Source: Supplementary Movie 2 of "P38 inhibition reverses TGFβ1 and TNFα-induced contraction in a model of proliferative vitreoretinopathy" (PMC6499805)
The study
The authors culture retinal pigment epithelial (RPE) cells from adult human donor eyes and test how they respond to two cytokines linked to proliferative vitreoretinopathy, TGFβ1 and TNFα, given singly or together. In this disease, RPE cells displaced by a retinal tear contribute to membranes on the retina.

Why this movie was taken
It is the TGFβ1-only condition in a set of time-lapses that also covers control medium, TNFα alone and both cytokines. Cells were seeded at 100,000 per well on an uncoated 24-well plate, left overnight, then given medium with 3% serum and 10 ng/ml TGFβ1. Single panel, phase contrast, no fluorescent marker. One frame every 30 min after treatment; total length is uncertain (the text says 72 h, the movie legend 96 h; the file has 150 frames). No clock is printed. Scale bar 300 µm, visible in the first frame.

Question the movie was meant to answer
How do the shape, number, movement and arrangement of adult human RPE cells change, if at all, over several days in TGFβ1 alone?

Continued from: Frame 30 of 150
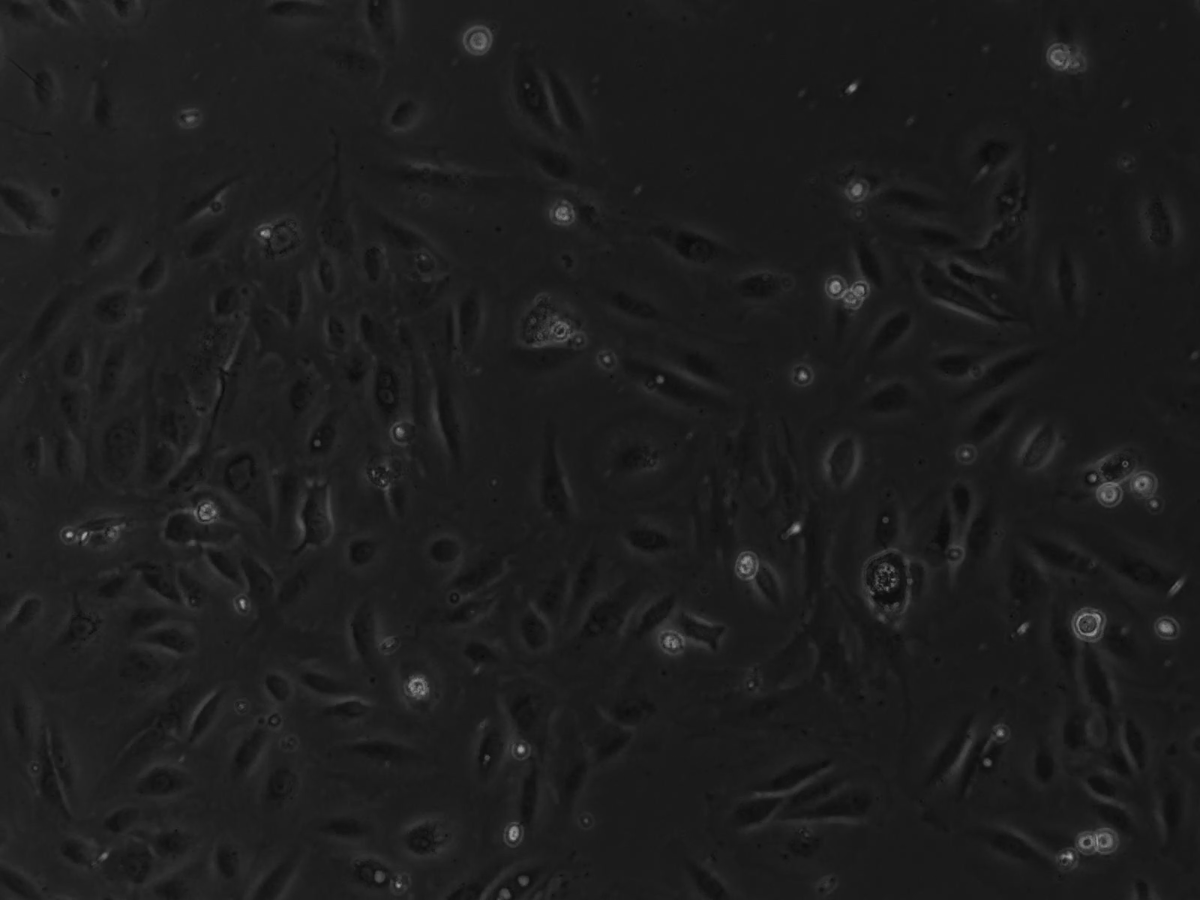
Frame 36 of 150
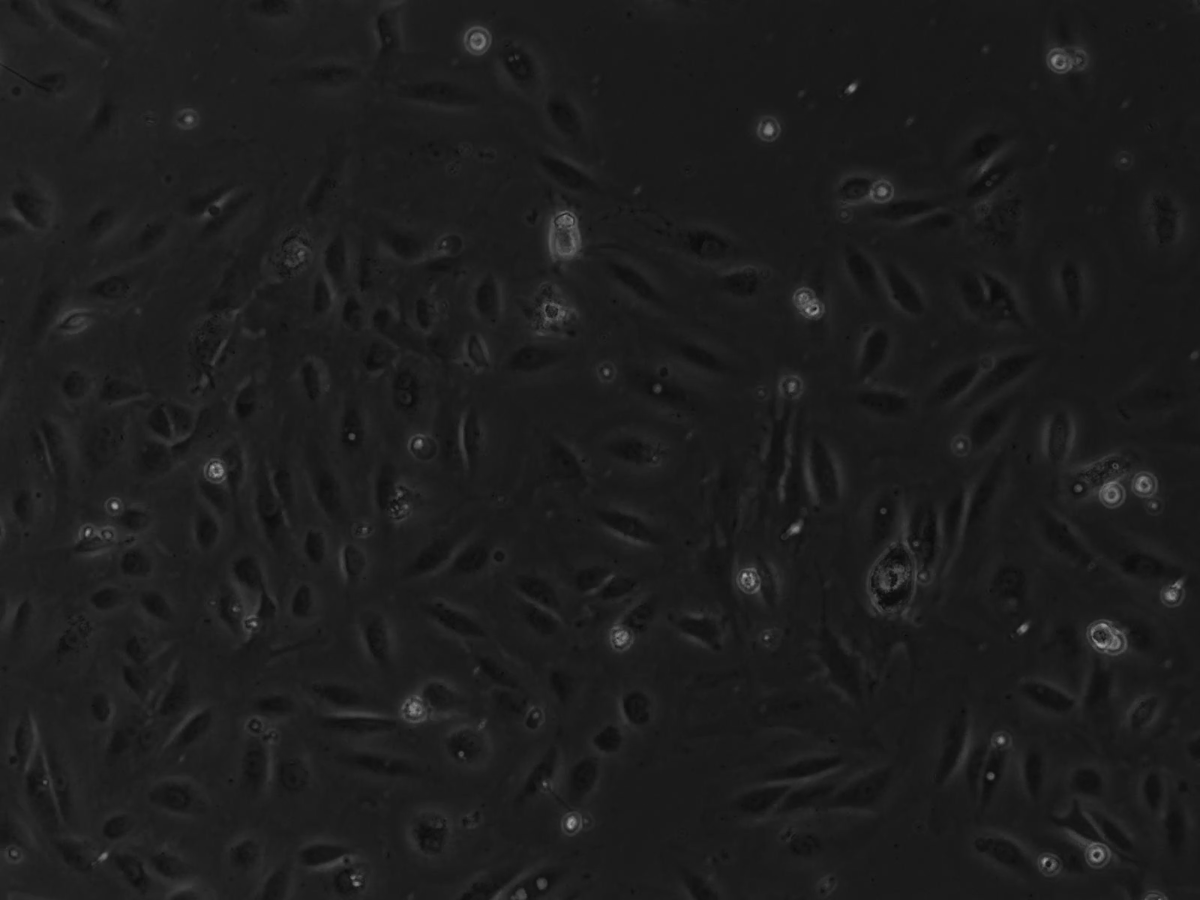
The RPE cells keep cycling between spreading and contraction. The pigmented cell right of centre completes its spreading: it stretches into a tapered, attached cell holding a large round inclusion, like a giant vacuole, beside dark pigment. Nearby, the thin cells draw back into narrow strands within about two hours, repeating a shape they had lost, which suggests recurring actomyosin tension on anchored processes. Their oval neighbour rounds for about an hour, then lengthens alongside them without dividing, so rounding alone is not mitosis here. In the upper group opposite the islands, a long pair briefly contracts into a bright, star-like form, then relaxes into flatter ovals.

Beside the upper-middle spindle cluster, a cell that already carried a small bright body pulls into a thick oval and leaves branched fibres on the plastic, probably retraction fibres. In other cells such fibres form both in mitotic rounding and when interphase cells lose adhesion [PMC10165398], and no daughters are seen, so the cause stays open.

The upper island loses several of its stretched, process-bearing cells to shorter ovals and spindles, which now occupy much of the gap toward the lower island. Migration and earlier division probably both contribute. At about 17.5 hours, elongation in any one cell comes and goes, although elongated cells remain commoner overall than in the first hours.

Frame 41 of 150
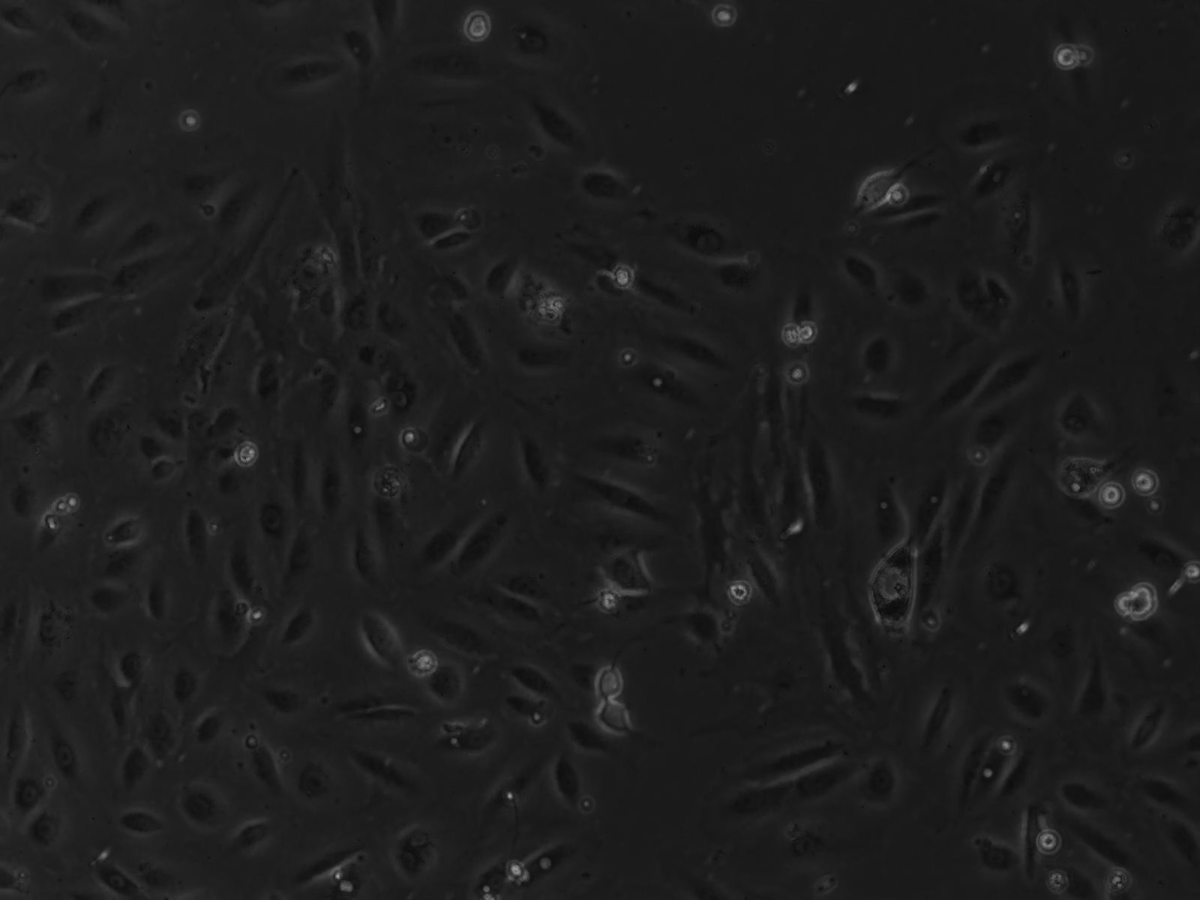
The RPE cells are still dividing about 20 hours into TGFβ1. Below centre, an attached cell that had spread broadly and then lost its spindle outline gives way within 30 minutes to a bright, two-lobed cell whose lower lobe already has angular edges, which fits late cytokinesis with one daughter beginning to respread.

The thick oval beside the upper-middle cluster stays round for about an hour more, then flattens abruptly. The small bright body left among flat cells is the one it carried before rounding, so nothing here requires a dying remnant; mitosis or temporary loss of adhesion both fit, and no daughters can be traced.

In the upper group opposite the islands, a cell suddenly thickens while keeping a long process. That retained anchor could mean contraction or early mitosis without full rounding.

Right of centre, the strands briefly widen, then draw into a longer, roughly parallel array. Long, tapered cells also reappear at the upper island's margin, so its earlier loss of stretched cells was not lasting. Most other cells remain ovals or short spindles: contractile elongation recurs locally, on top of a modest overall lengthening that does not affect every cell.

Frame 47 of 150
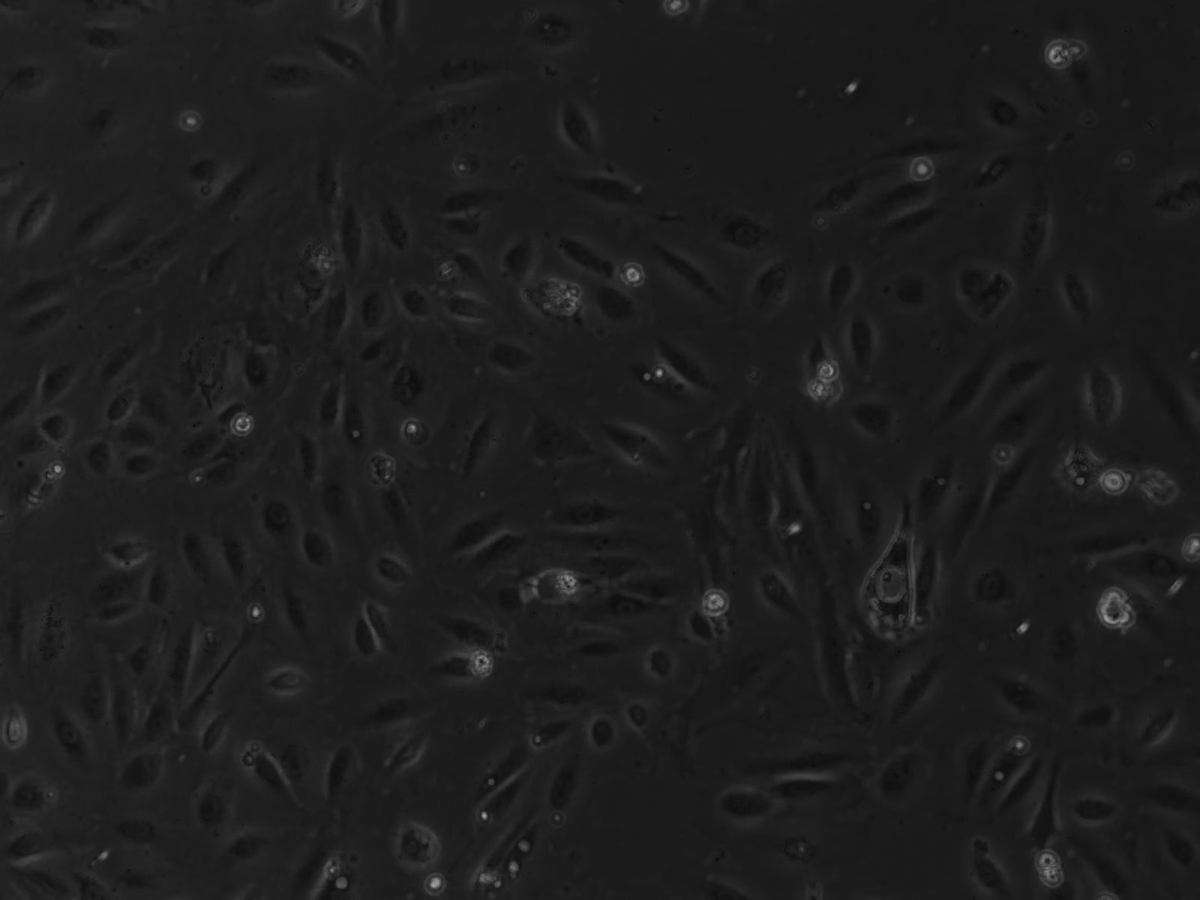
The RPE cells continue to divide at about 23 hours, and the daughters fill bare space. The two-lobed cell below centre flattens within 30 minutes, and small, compact cells then occupy its site, confirming the cytokinesis reading. Just above, an angular cell rounds beside a small bright body, then flattens within 30 minutes into a growing stack of spindles. Near the gap between the islands, an attached cell rounds and within an hour gives way to small, flat cells. Both sequences fit mitosis, though crowding hides the exact daughters.

In the upper group opposite the islands, the thick cell thins back among parallel spindles. Division is possible there, but transient contraction is enough to explain it.

Loss accompanies growth: at the far right, a smooth, rounded body crumples, probably dying. The long, tapered cells of the upper island again give way mostly to shorter spindles and ovals, while the strands right of centre persist but rearrange. Flat, attached cells are now about two-thirds more numerous than in the first hours, a rise much like that in the control-medium movie, so TGFβ1 alone has not arrested growth; elongated forms persist across the population but not in any fixed set of cells.

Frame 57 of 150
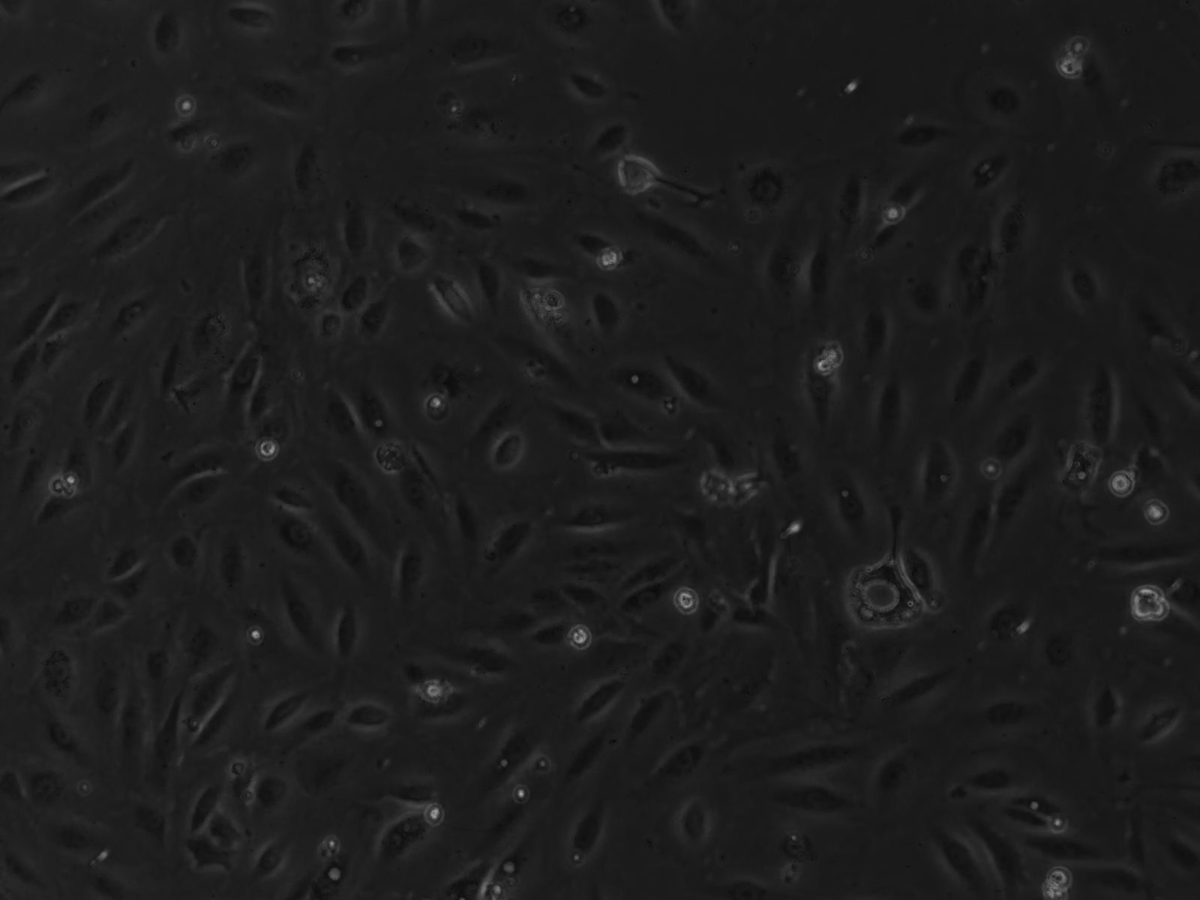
The RPE cells keep proliferating at about 28 hours and increasingly form a crowded field with local parallel streams, so the islands are harder to tell apart. Above centre, an isolated oval becomes bright and two-lobed, then gives way within 30 minutes to flat cells; two compact cells later occupy its site, strongly supporting division. In the spindle stack, a bright attached cell beneath a rounded body is replaced within an hour by small, flat cells, probably daughters. The process-bearing neighbour of the first pair has now thickened, from contraction or early mitosis.

Right of centre, the long strands come apart over about three hours, leaving scattered shorter cells and, late on, a bright, ragged body that could be contracted or dying. The once-pigmented, vacuole-like cell below them broadens but keeps a thin process, probably as tension redistributes over its remaining anchors. Losing the most persistent strands shows that extreme elongation is not stable in single cells. Crowding could favour the streams, but the control-medium field is denser at this time and its neighbouring cells are much less aligned, so crowding alone is probably not enough.

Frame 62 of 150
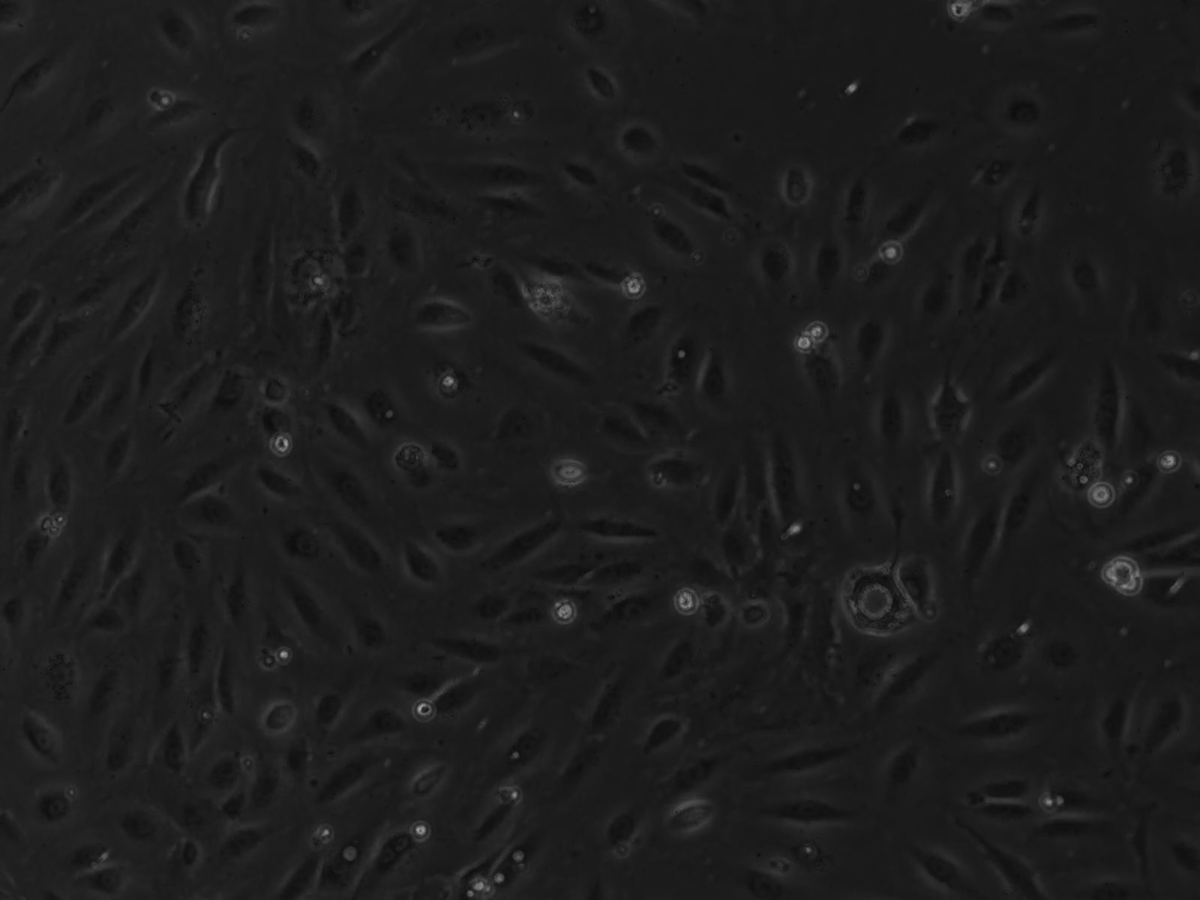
The RPE cells keep dividing and contracting at about 30.5 hours, with both events resolving quickly. In the upper group opposite the islands, a flat cell thickens into an angular form, then 30 minutes later pinches into two linked lobes. These flatten within another 30 minutes into small neighbouring cells, which favours cytokinesis with incomplete rounding, though two contracting neighbours could look alike.

The thick, process-bearing cell above centre flattens within 30 minutes. Nearby, a spindle then thickens and relaxes over about an hour without clear daughters, so contraction is enough to explain it. The bright, ragged body right of centre disappears within 30 minutes and parallel spindles later occupy its site, which favours a contracted, respreading cell over the dying one considered earlier. Below them another cell briefly thickens into an angular form, then flattens.

The vacuole-like cell keeps its anchor, and bare plastic remains at the upper edge. TGFβ1 alone still leaves mainly short spindles and ovals, with contractility showing as brief, local episodes.

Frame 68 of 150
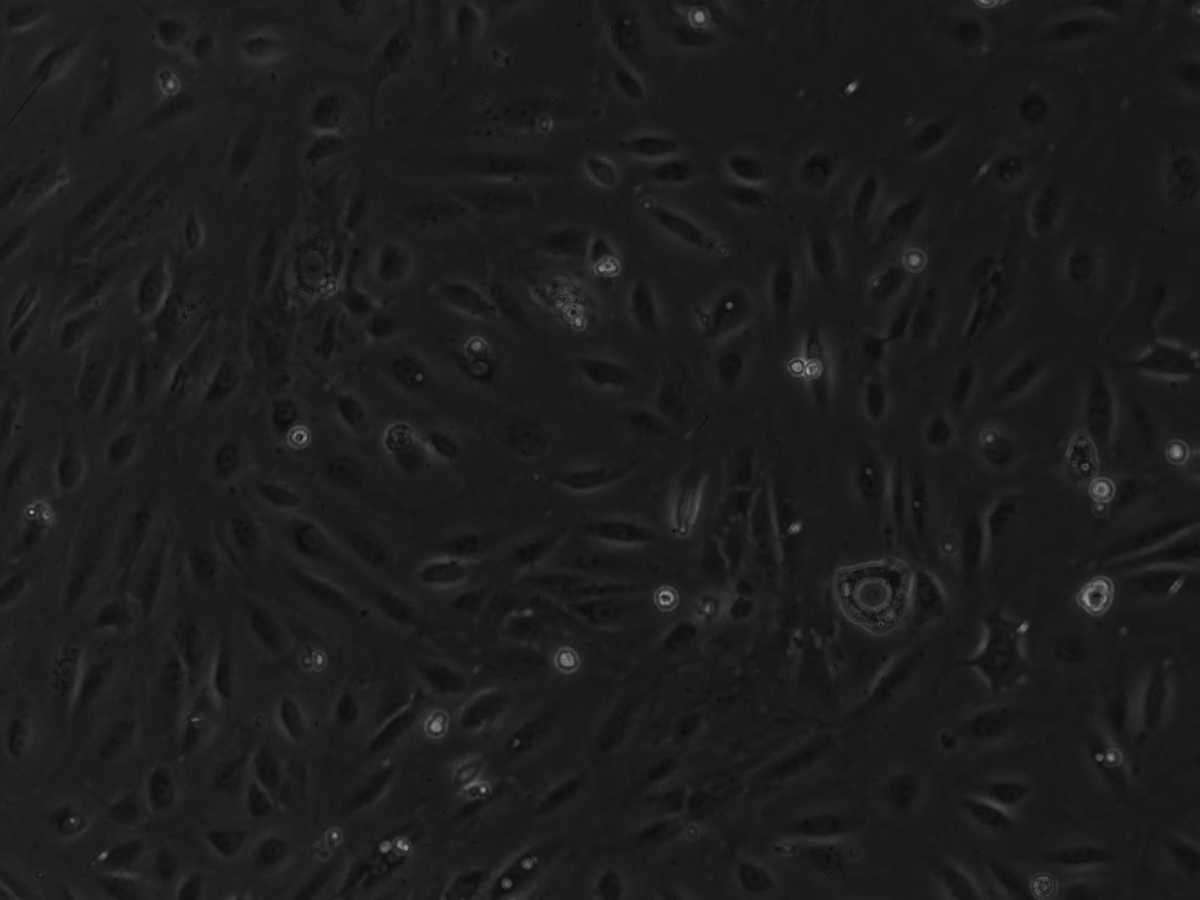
The RPE cells are still contracting and probably dividing at about 33.5 hours. Just above the vacuole-like cell, a thick oval rounds for about an hour, then gives way within 30 minutes to narrower cells. Slender, parallel spindles later lie there; this tempo fits mitosis, though the daughters cannot be traced with certainty. In contrast, a bright oval near the centre settles over about an hour into a single spindle, so it respread without visible division.

Several other cells near the centre pull into beaded or branched forms with long processes for only one frame, then flatten. Probably these are bursts of actomyosin contraction, or cytokinesis without full rounding. A star-shaped cell below the vacuole-like cell is just appearing.

The vacuole-like cell finally loses its thin upward process and becomes compact, consistent with release of an anchor. The rounded doublet above it never spreads, suggesting dead material carried by moving neighbours. Most cells remain ovals or short spindles, so TGFβ1 alone has still produced no uniform transition.

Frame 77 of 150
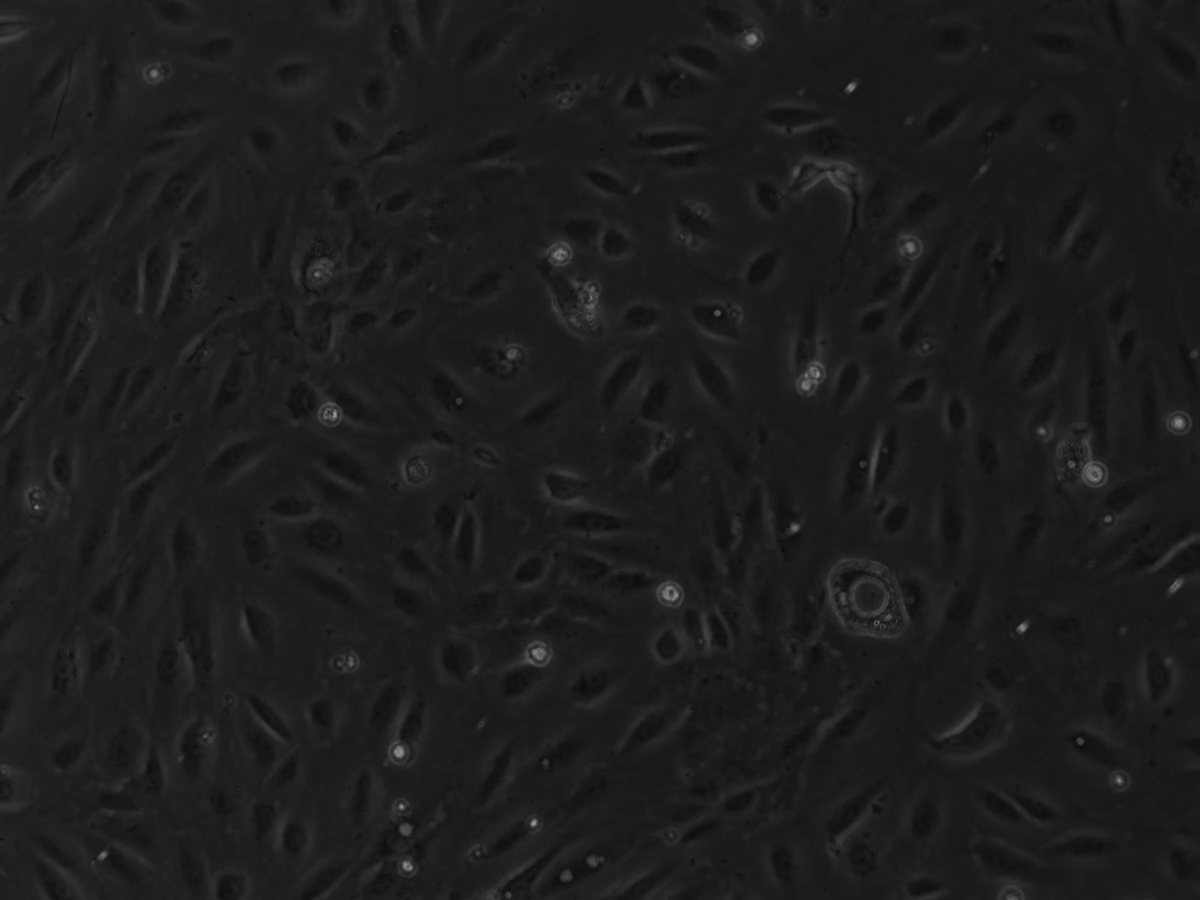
The RPE cells are still dividing between about 33.5 and 38 hours, often without becoming spherical. The star-shaped cell below the vacuole-like cell pulls into a bright dumbbell with processes still attached, and 30 minutes later two separate flat cells lie there and stay. What looked like mere contraction is therefore most likely cytokinesis in a strongly anchored cell. In the upper group opposite the islands, a bright oval likewise gives way within an hour to two small, compact cells. Another cell in that group has just become a bright arch with a long trailing process; this could be contraction against a retained adhesion or another such division.

Left of centre, a ragged bright form gives way within an hour to two spindles side by side, which fits either reading. Above the vacuole-like cell, a cell thickens beside an existing spindle and then narrows, so that pair is not evidence of mitosis. Below the vacuole-like cell, another cell now bends into a bright-edged crescent.

A rounded body drifts out of view without spreading, consistent with dead or detached material. Ovals and short spindles occupy more of the upper gap, through migration and division. Brief, branched forms should thus not all be read as contractility, and there is still no uniform elongation under TGFβ1.

